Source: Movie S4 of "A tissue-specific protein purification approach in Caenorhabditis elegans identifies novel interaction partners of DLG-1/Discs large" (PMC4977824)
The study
The authors build a way to purify tagged proteins and their partners from chosen tissues of the nematode Caenorhabditis elegans. One protein they then examine more closely is F32A7.5, previously uncharacterised, which they call MAPH-1.1.

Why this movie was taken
It is one of a set filming this protein in different tissues of living worms; this one is of the posterior bulb of the pharynx. GFP was inserted at the start of the endogenous maph-1.1 gene by CRISPR/Cas9, so the grey signal reports where the GFP-tagged protein is. No other treatment is given. Single greyscale panel, spinning disc confocal, 60x objective. The image has been rotated, leaving black corners. The printed clock runs from 00:00 to 02:00 over 121 frames, read here as minutes:seconds, so about 1 frame per second. No scale bar; the methods give 110 nm per pixel, but whether the file was resized is not stated. Worm stage and orientation are not stated for this movie.

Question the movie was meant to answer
How is the tagged protein distributed in living tissue, and does that distribution change over time, and if so how?

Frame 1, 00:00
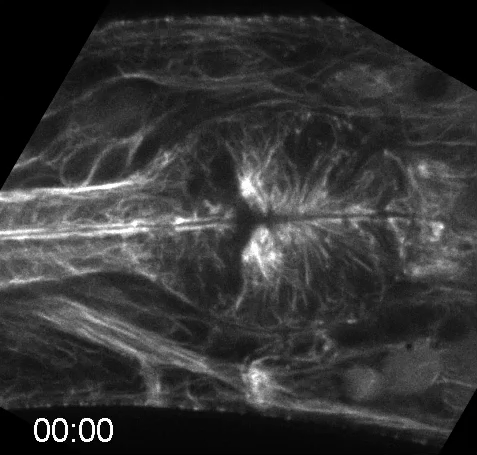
GFP-tagged MAPH-1.1 is lighting up a fibrous network in the back of the worm's feeding organ, and the pattern looks cytoskeletal. The isthmus brings food to the posterior bulb, where radially arranged muscle opens the lumen and works the cuticular grinder, whose plates are fixed to the apical surfaces of two sets of these muscle cells (PMC7239488). The muscle cells are polarised, with apical surfaces facing the lumen and basal surfaces at the bulb's edge.

MAPH-1.1 follows that polarity: fibres fan outward from the lumen, densest beside the dark, unlabelled grinder region, while paired bright lines follow the isthmus lumen. Fibres this long suggest microtubules, which in many epithelia are anchored apically without a centrosome. Radial myofilaments run the same way, but finer, branching strands outside the muscle make a purely myofilament label less likely. Marginal cells sit between the muscle cells around the lumen, so without a muscle marker some fibres may be theirs. Outside the pharynx, the labelled oblique bundles are probably nerve processes heading toward the ventral cord, and the mesh around dark rounded areas is probably cytoplasm around nuclei.

The bulb lumen is a narrow line, so the muscle appears relaxed, though one frame cannot show whether it is pumping. The time series will test whether these fibres stay put, lengthen and shorten, or carry moving protein.

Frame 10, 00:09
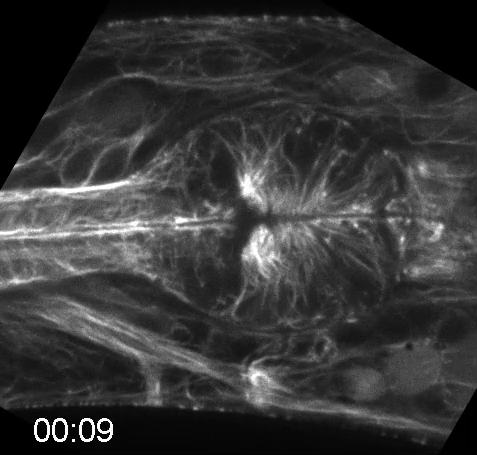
The bulb muscle stays at rest while its fine MAPH-1.1 fibres rearrange around a fixed framework. The lumen remains a closed line and the grinder region holds its place in every sampled frame, which supports the earlier reading of relaxed muscle, although a pump lasting a fraction of a second could fall between frames. The dense foci flanking the grinder, the paired isthmus lines and the probable nerve bundles also persist, so most of the protein stays on stable arrays.

Thinner strands change over these seconds: radial fibres behind the grinder bend or shift, and several can now be followed farther toward the basal edge. With no contraction to pull them, this favours flexible microtubules over myofilaments fixed between the muscle's two surfaces. Microtubules in other cells grow at tenths of a micrometre per second, so some extension is plausible, but strands sliding or drifting into the focal plane would look similar. No tip can be tracked clearly enough to claim growth.

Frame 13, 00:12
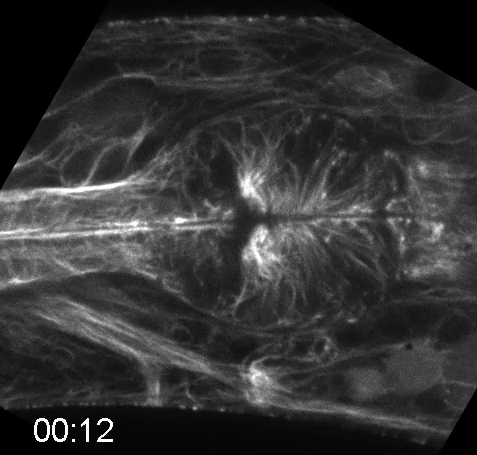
The bulb muscle remains relaxed, and MAPH-1.1 keeps the same overall distribution over these three seconds. The lumen stays a closed line, and the dense arrays flanking the grinder hold their positions. The fibre leaving the lower grinder array still reaches the basal edge of the bulb, so at least some strands last longer than this interval. Slight changes in the finer radial strands and the beads along them are no larger than the flicker between successive frames, so they do not show growth, shrinkage or transport.

Outside the pharynx, the probable nerve bundle and its short side branch to the body wall also stay put, as expected if their filaments are tightly bundled. The regularly spaced puncta at the body surface persist too. They are probably filaments in the epidermis cut in cross-section, because other work describes circumferential microtubules there. That would fit a microtubule label shared across tissues, though surface-anchored puncta of another kind remain possible.

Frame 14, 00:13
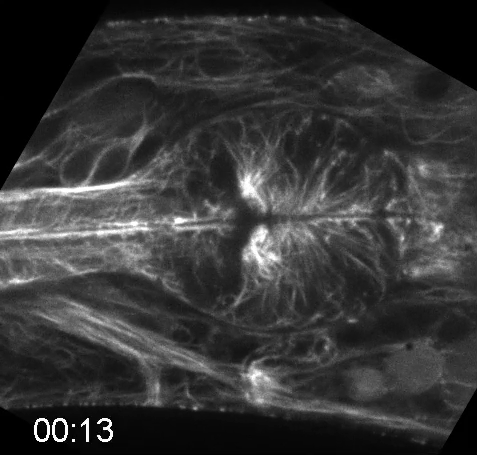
The bulb muscle stays relaxed and MAPH-1.1 keeps its distribution over this second, with the lumen closed and both dense arrays beside the grinder in place. Fine radial strands look crisper throughout the field, including outside the pharynx, so this is probably a sharper image rather than new filaments. The fibre from the lower grinder array still reaches the basal edge. Microtubules growing at the rates known from other cells would add only a few tenths of a micrometre in this time, so the lack of visible growth does not argue against dynamic ends.

The paired luminal lines also keep the same interruption where the isthmus widens into the bulb. Because it persists while the lines on either side stay bright, it is probably a local feature of the apical arrays, perhaps fewer filaments there, or a place where they leave the focal plane.

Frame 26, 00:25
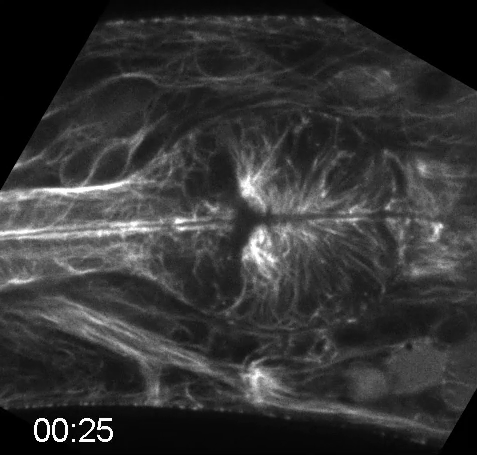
Over these twelve seconds the resting bulb muscle remodels its fine MAPH-1.1 fibres while the dense arrays beside the grinder stay anchored. The fibre from the lower array, oblique at first, becomes a smooth curve but still runs between the array and the basal edge. Such bending without visible contraction again fits flexible microtubules better than myofilaments under tension between two surfaces. Behind the grinder, an upper strand that has hooked over at its outer end since the start keeps that shape around a dark rounded space, probably a nucleus or other organelle that it bends around.

In the front half of the bulb, separate strands below the lumen emerge from what was diffuse signal, and a straight fibre from the upper array becomes easier to follow toward the basal edge. Growth, bundling or movement into the focal plane could each explain this, and no tip shows steady advance.

The interruption in the luminal lines now looks narrower, so it is less fixed than I suggested, though a small focus change could also do this.

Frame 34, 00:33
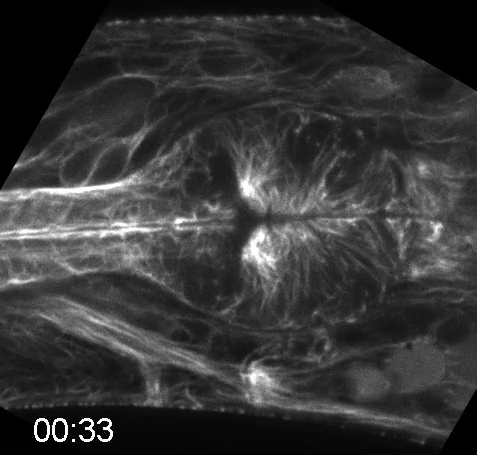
The resting bulb muscle turns over individual MAPH-1.1 fibres while its apical arrays hold. The curved fibre that ran from the lower grinder array to the basal edge loses its stretch nearest the array within about four seconds. An oblique remnant stays at the basal edge and is fainter by the end. If these are microtubules, release from the array, severing or shrinkage would each explain this. MAPH-1.1 leaving that stretch, or the fibre tilting out of focus, would look similar. The closed lumen and steady outline argue against contraction pulling it away.

The separate strands below the front lumen also fade back into diffuse signal, so their earlier appearance was not lasting assembly. Beside the grinder, the upper array's oblique strand gives way to a more even fan, and straighter fibres splay from the lower array. The cells thus seem to keep anchoring sites near the lumen while the filaments reaching from them are replaced or rearranged within seconds. Slight pattern changes outside the pharynx suggest that some of this is focal drift.

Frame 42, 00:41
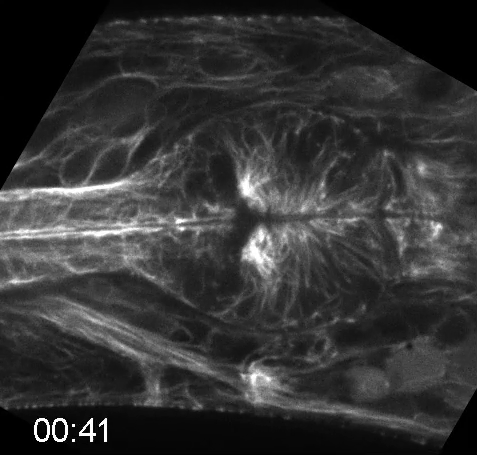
The resting bulb muscle restores a MAPH-1.1 link between the lower grinder array and the basal edge, in a new form. The oblique strand there first thins to a faint, beaded trace with a small loop at its basal end. Over the next few seconds it strengthens into a forked strand that can again be followed from the basal edge up toward the array. The earlier fading therefore did not mean this connection was permanently lost. If these are microtubules, regrowth along the same route or sliding of neighbouring filaments could rebuild it, but no tip visibly advances, and return to the focal plane remains possible.

The lower array also rearranges internally: a dark gap next to the lumen, poorly defined at 00:33, is clear by 00:41. Filaments probably part there around a fixed anchoring site, though a slightly different optical slice could expose the gap.

Behind the grinder, the lower fan resolves into straighter, more separate fibres. A dark curved boundary toward the valve also becomes clearer, so some of this sharpening is probably a focal shift. The dense arrays and closed lumen persist, again without visible pumping.

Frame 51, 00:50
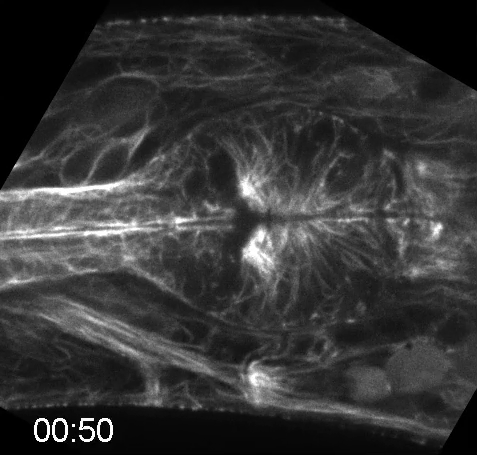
The resting bulb muscle keeps its MAPH-1.1 arrays anchored beside the grinder while the link to the basal edge is remodelled again. The forked strand below the lower array narrows, then for a few seconds forms a more continuous, kinked path from array to basal edge. By the end it is faint and beaded. The cell therefore seems to reuse this route with connections lasting only seconds. If these are microtubules, turnover or sliding within a small group could do this better than one long-lived fibre. Patchy MAPH-1.1 binding is also possible, and no moving tip or bead can be followed.

Behind the grinder, the lower fan's outer ends fade while its inner parts stay bright. The boundary near the valve blurs too, and detail shifts outside the pharynx, so the focal plane has probably moved slightly. The closed lumen again shows no visible pumping.

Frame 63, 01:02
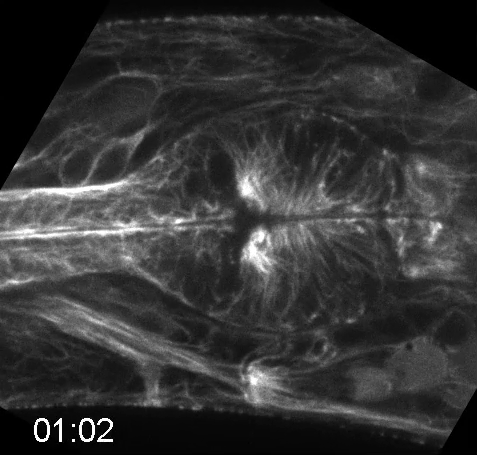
The resting bulb muscle keeps its MAPH-1.1 arrays beside the grinder, but the lower array changes internally. An oblique strand on its basal side briefly stands out, straight and pointing basally toward the valve, between about 00:51 and 00:54. By about 01:00 shorter prongs have replaced it. The dark gap next to the lumen stays open throughout, and a strand on its valve side makes it look more enclosed by the end. The earlier "stable" reading should therefore apply to the anchoring site, not to every filament in it. If these are microtubules, filaments may be splaying, bending or being lost within the bundle, though a slightly different optical slice could also contribute.

The link to the basal edge strengthens again into a curved strand reaching up toward this array, another sign that the route is reused. Behind the grinder, the hooked upper strand keeps its shape around the same dark rounded space, while the long lower fibres lose contrast toward the valve. Rounded profiles outside the pharynx also change, so focal drift probably contributes. The closed lumen still shows no pumping, and no fibre tip can be followed.

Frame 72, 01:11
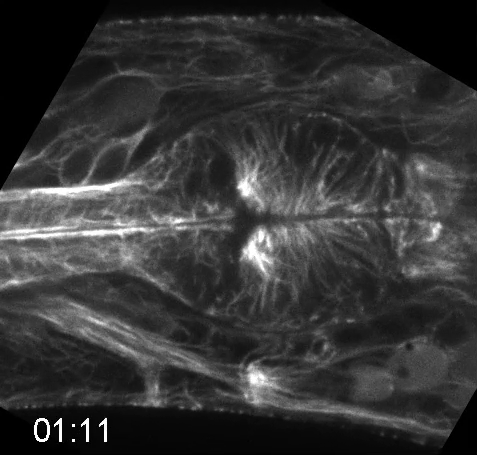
The resting bulb muscle reorganises the lower grinder array again, so that its basal side opens into a splayed bundle. The gap beside the lumen stays open but becomes a slit between two bright bars, while the basal side separates into several straight MAPH-1.1 prongs by the last few seconds. A change in the gap's shape at a fixed place fits filaments shifting within a bundle, though a small focus change could also reshape it.

The curved link to the basal edge persists for several seconds as a beaded, oblique strand. It then becomes wavy and fainter, leaving a bent remnant at the basal edge beside the straighter prongs. If these are microtubules, filaments may be bending, sliding or being replaced, but no tip is seen advancing.

Behind the grinder, radial fibres in the upper half also become more distinct. Since profiles outside the pharynx change too, some of this is probably focal drift. The closed lumen again gives no sign of contraction.

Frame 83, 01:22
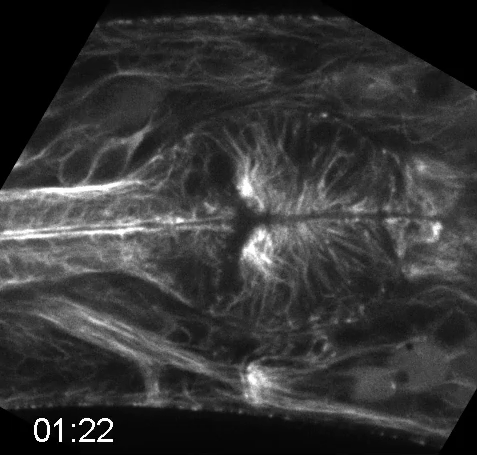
The resting bulb muscle keeps the lower grinder array's straight basal prongs for most of these eleven seconds, changing their number and spacing, while the upper array spreads its fibres. The prongs are sharpest in the first few seconds, and two or three thinner ones remain at the end. From about 01:15 a fine strand also leaves the tip of the bundle toward the valve. The gap inside the array stays open, less distinct at about 01:16 and clearer again by 01:21. Filaments therefore probably shift around a lasting gap, though focus changes could mimic this. The strand from the basal edge loses its basal end for several seconds, leaving a detached oblique piece. It then reaches the edge again, another reuse of that route.

The upper array's front fibres gradually separate into strands arching toward the basal edge. In front of them, dark rounded spaces seen since the start, probably nuclei or other organelles, become more clearly outlined as a cross-strand between them sharpens. Tissue outside the pharynx also changes near the end, so some of this is probably focal drift. The lumen stays closed, and no tip can be followed.

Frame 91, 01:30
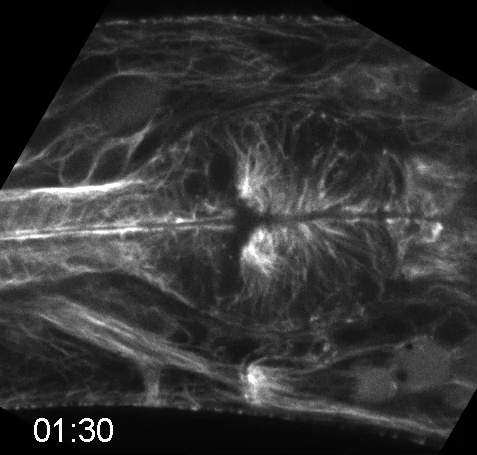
The resting bulb muscle keeps reshuffling filaments around its grinder anchors, while the isthmus holds a much steadier scaffold. In the isthmus, the paired luminal MAPH-1.1 lines and the bright line along one basal edge stay in place, and only the fine mesh between them changes texture. If these are microtubules, tightly bundled lengthwise arrays probably persist while single cross-strands turn over or shift.

In the bulb, the lower array's gap stays open beside the lumen while the bright strands along its basal side shift. The curved strand from the basal edge lasts through the first several seconds, then shrinks to a short remnant. The upper array briefly shows a short, straight strand toward the valve, which shortens from view within a few seconds, and its compact bright focus loosens into a brush. Shrinkage or tilting out of focus would both fit. Toward the valve, a long curved fibre in the lower half becomes easier to follow as nearby strands gather near the lumen. Slight focal drift could contribute; the closed lumen shows no pumping.

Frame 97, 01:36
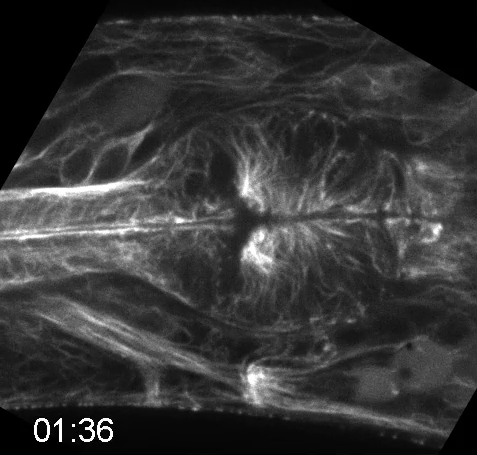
The resting bulb muscle rebuilds the inside of the lower grinder array while the anchoring site itself stays put. A bright oblique MAPH-1.1 strand strengthens along the basal side of the array's gap within about three seconds. By the end, the basal part is a compact mass, and the gap beside the lumen is paler but still visible. If these are microtubules, filaments are probably sliding together or bundling, though a new optical slice could cut through a neighbouring strand. The remnant of the basal-edge link becomes hard to separate from several wavy strands hanging from the array, so that route may now be shared.

In front of the grinder, a bright bead on one luminal line keeps both its place and its brightness, as it has since the start, so it is a lasting local feature of the apical array and not cargo in transit. Toward the valve, curved boundaries sharpen in both halves and the long lower fibre loses its outer end. That paired change suggests some focal drift. The lumen stays closed.

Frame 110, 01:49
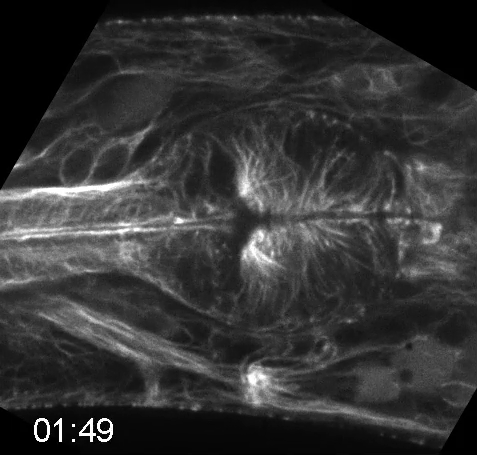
The resting bulb muscle strengthens one oblique MAPH-1.1 strand at the edge of the lower grinder array until it stands out as a spike. Fainter strands already run past the array's edge toward the valve from about 01:38. Between 01:42 and 01:47 the bright strand straightens and sharpens over them. If the file keeps 110 nm per pixel, its bright end gains only about half a micrometre in this interval. Microtubules in the worm's epidermis grow at about 0.26 micrometres per second (PMC7043892), so this need not be growth. Bundling, more bound MAPH-1.1 or a fibre tilting into focus could also brighten a strand already there.

The upper array gains a straight, thinner strand toward the valve at about 01:47. Its roughly four micrometres appear within about two seconds, faster than that growth rate allows, so it probably slid or tilted into focus, or loaded MAPH-1.1.

In front of the upper array, the cross-strand between two dark rounded spaces disappears by 01:44. The spaces remain and now look like one lengthened gap, so the filament was more changeable than the organelles it probably passed between. The luminal bead stays in place, and the lumen remains closed.

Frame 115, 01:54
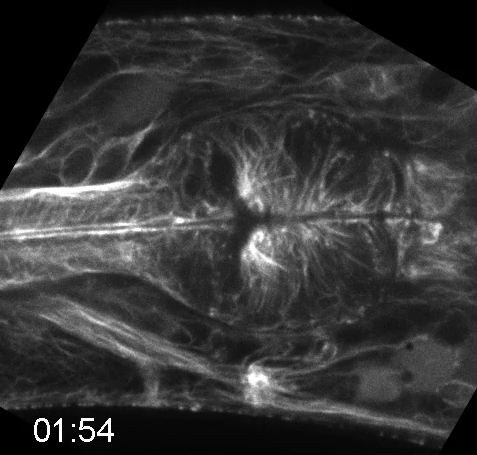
The resting bulb muscle brightens the strand it set out from the lower grinder array, while MAPH-1.1 builds up at one spot on the basal edge. The spike stays straight and becomes thinner and sharper, but its bright end gains only about 0.3 micrometres. If it is a microtubule bundle, it is probably gathering filaments or MAPH-1.1 more than lengthening. A fibre settling into focus could also look this way. The thin straight strand from the upper array brightens over the same seconds without gaining clear length, so the two arrays may be changing together, or the focal plane may have moved onto both.

At the basal edge in front of the lower array, a punctum brightens from about 01:51 and holds its place to the end. A loose row of beads lies between it and the lumen. This could be filament ends gathering at the basal surface, or a filament seen partly end-on, since no bead can be followed along the row.

In front of the upper array, strands again partly enclose a dark rounded space, as expected if an organelle stays there while filaments around it move in and out of focus. The lumen remains closed.

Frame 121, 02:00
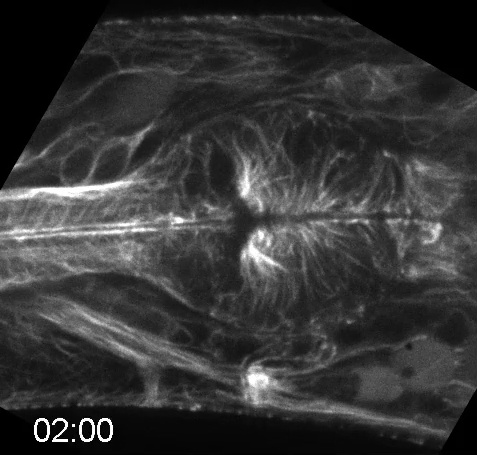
The resting bulb muscle dims the MAPH-1.1 spot on its basal edge but does not lose it, while the spike from the lower grinder array stays in place. The punctum loses about a third of its contrast by 01:57, then holds to the end at the same place, so a small basal cluster or attachment lasts. The row of beads gives way to a faint, looping mesh between the basal edge and the array, the same route used before. If these are microtubules, one crossing the focal plane and then tilting or shrinking could explain both changes.

The spike gains only about 0.2 micrometres but brightens further, and by the end it looks broader, with several prongs splaying basally beside it. This suggests more filaments or more MAPH-1.1 along a bundle that is no longer clearly extending, or a slight focus change. The thin straight strand from the upper array also lasts to the end. In front of that array, strands again outline dark rounded spaces, supporting persistent organelles. The isthmus lines, luminal bead and closed lumen hold, so the movie ends with lasting apical scaffolds and changeable radial filaments, without visible pumping.

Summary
The posterior bulb is polarised muscle, with marginal cells between the muscle cells: pumping opens its lumen and works the grinder, which crushes food. GFP-tagged MAPH-1.1 follows that polarity, with dense arrays beside the grinder, paired lines along the isthmus lumen and radial fibres reaching toward the basal edge. The pattern fits microtubules anchored at the apical side, though there is no tubulin marker here to prove it. The lumen stayed closed in every frame, so pumping did not visibly drive the changes, although a pump of about 200 ms (PMC4791602) could fall between frames. Anchoring sites persisted throughout while finer fibres rearranged. A link from the lower array to the basal edge curved by 00:25, broke up by 00:33, and re-formed and faded several times afterwards. A gap in the lower array became clear between 00:33 and 00:41 and then changed shape without clearly closing. An oblique strand stood out from this array briefly at about 00:51, and again as a lasting spike from about 01:42. From about 01:47 a thinner straight strand lay in the upper array. Slight focal drift probably contributed to some of these changes.

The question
The movie answers the distribution part clearly: MAPH-1.1 lies along filaments in several tissues, densest near the bulb lumen beside the grinder (00:00, repeated at 02:00). The same paper's head movie shows the same arrays beside the grinder. It answers the change part only partly. The overall distribution is steady over two minutes, but individual radial strands bend, fade and reappear within seconds (compare 00:25, 01:02 and 01:30). The spike mostly brightened: its bright end gained only about half a micrometre from 01:36 to 01:49, and about as much again by 02:00, if the file keeps 110 nm per pixel. The upper strand appeared too fast for growth at the 0.26 micrometres per second measured in the worm's epidermis (PMC7043892). One focal plane cannot separate growth, sliding or protein binding from fibres moving in and out of focus. Binding is a real alternative: in the paper's photobleaching movie of the hypodermis, the bleached area recovers from about a third to about 60% of its starting signal within 20 seconds. The microtubule identity remains an inference, and transport along fibres was not seen.

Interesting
1. The lower grinder array repeatedly sends strands along one route to the basal edge (00:25, 00:41, 01:02). The muscle may have a preferred attachment or guiding site there. I am moderately sure of the recurrence and unsure of its cause. Fast z-stacks with labelled tubulin and the plus-end marker EBP-2 would separate regrowth from drift.

2. The isthmus keeps its lengthwise luminal lines while bulb fibres rearrange (00:00, 01:30, 02:00). Isthmus filaments may be more stable or more tightly bundled. I am fairly sure of the contrast. Photobleaching tagged tubulin and MAPH-1.1 in both regions would show whether filaments or bound protein turn over differently.

3. Rounded bodies outside the bulb, near the probable ventral nerve bundle, hold diffuse rather than fibrous signal, and a second dark spot is clear by 01:11. They may be excretory gland cells or coelomocytes with unbound MAPH-1.1 and vesicles that exclude it; autofluorescence is possible. I am unsure of their identity. Untagged controls and cell-specific markers would test this.

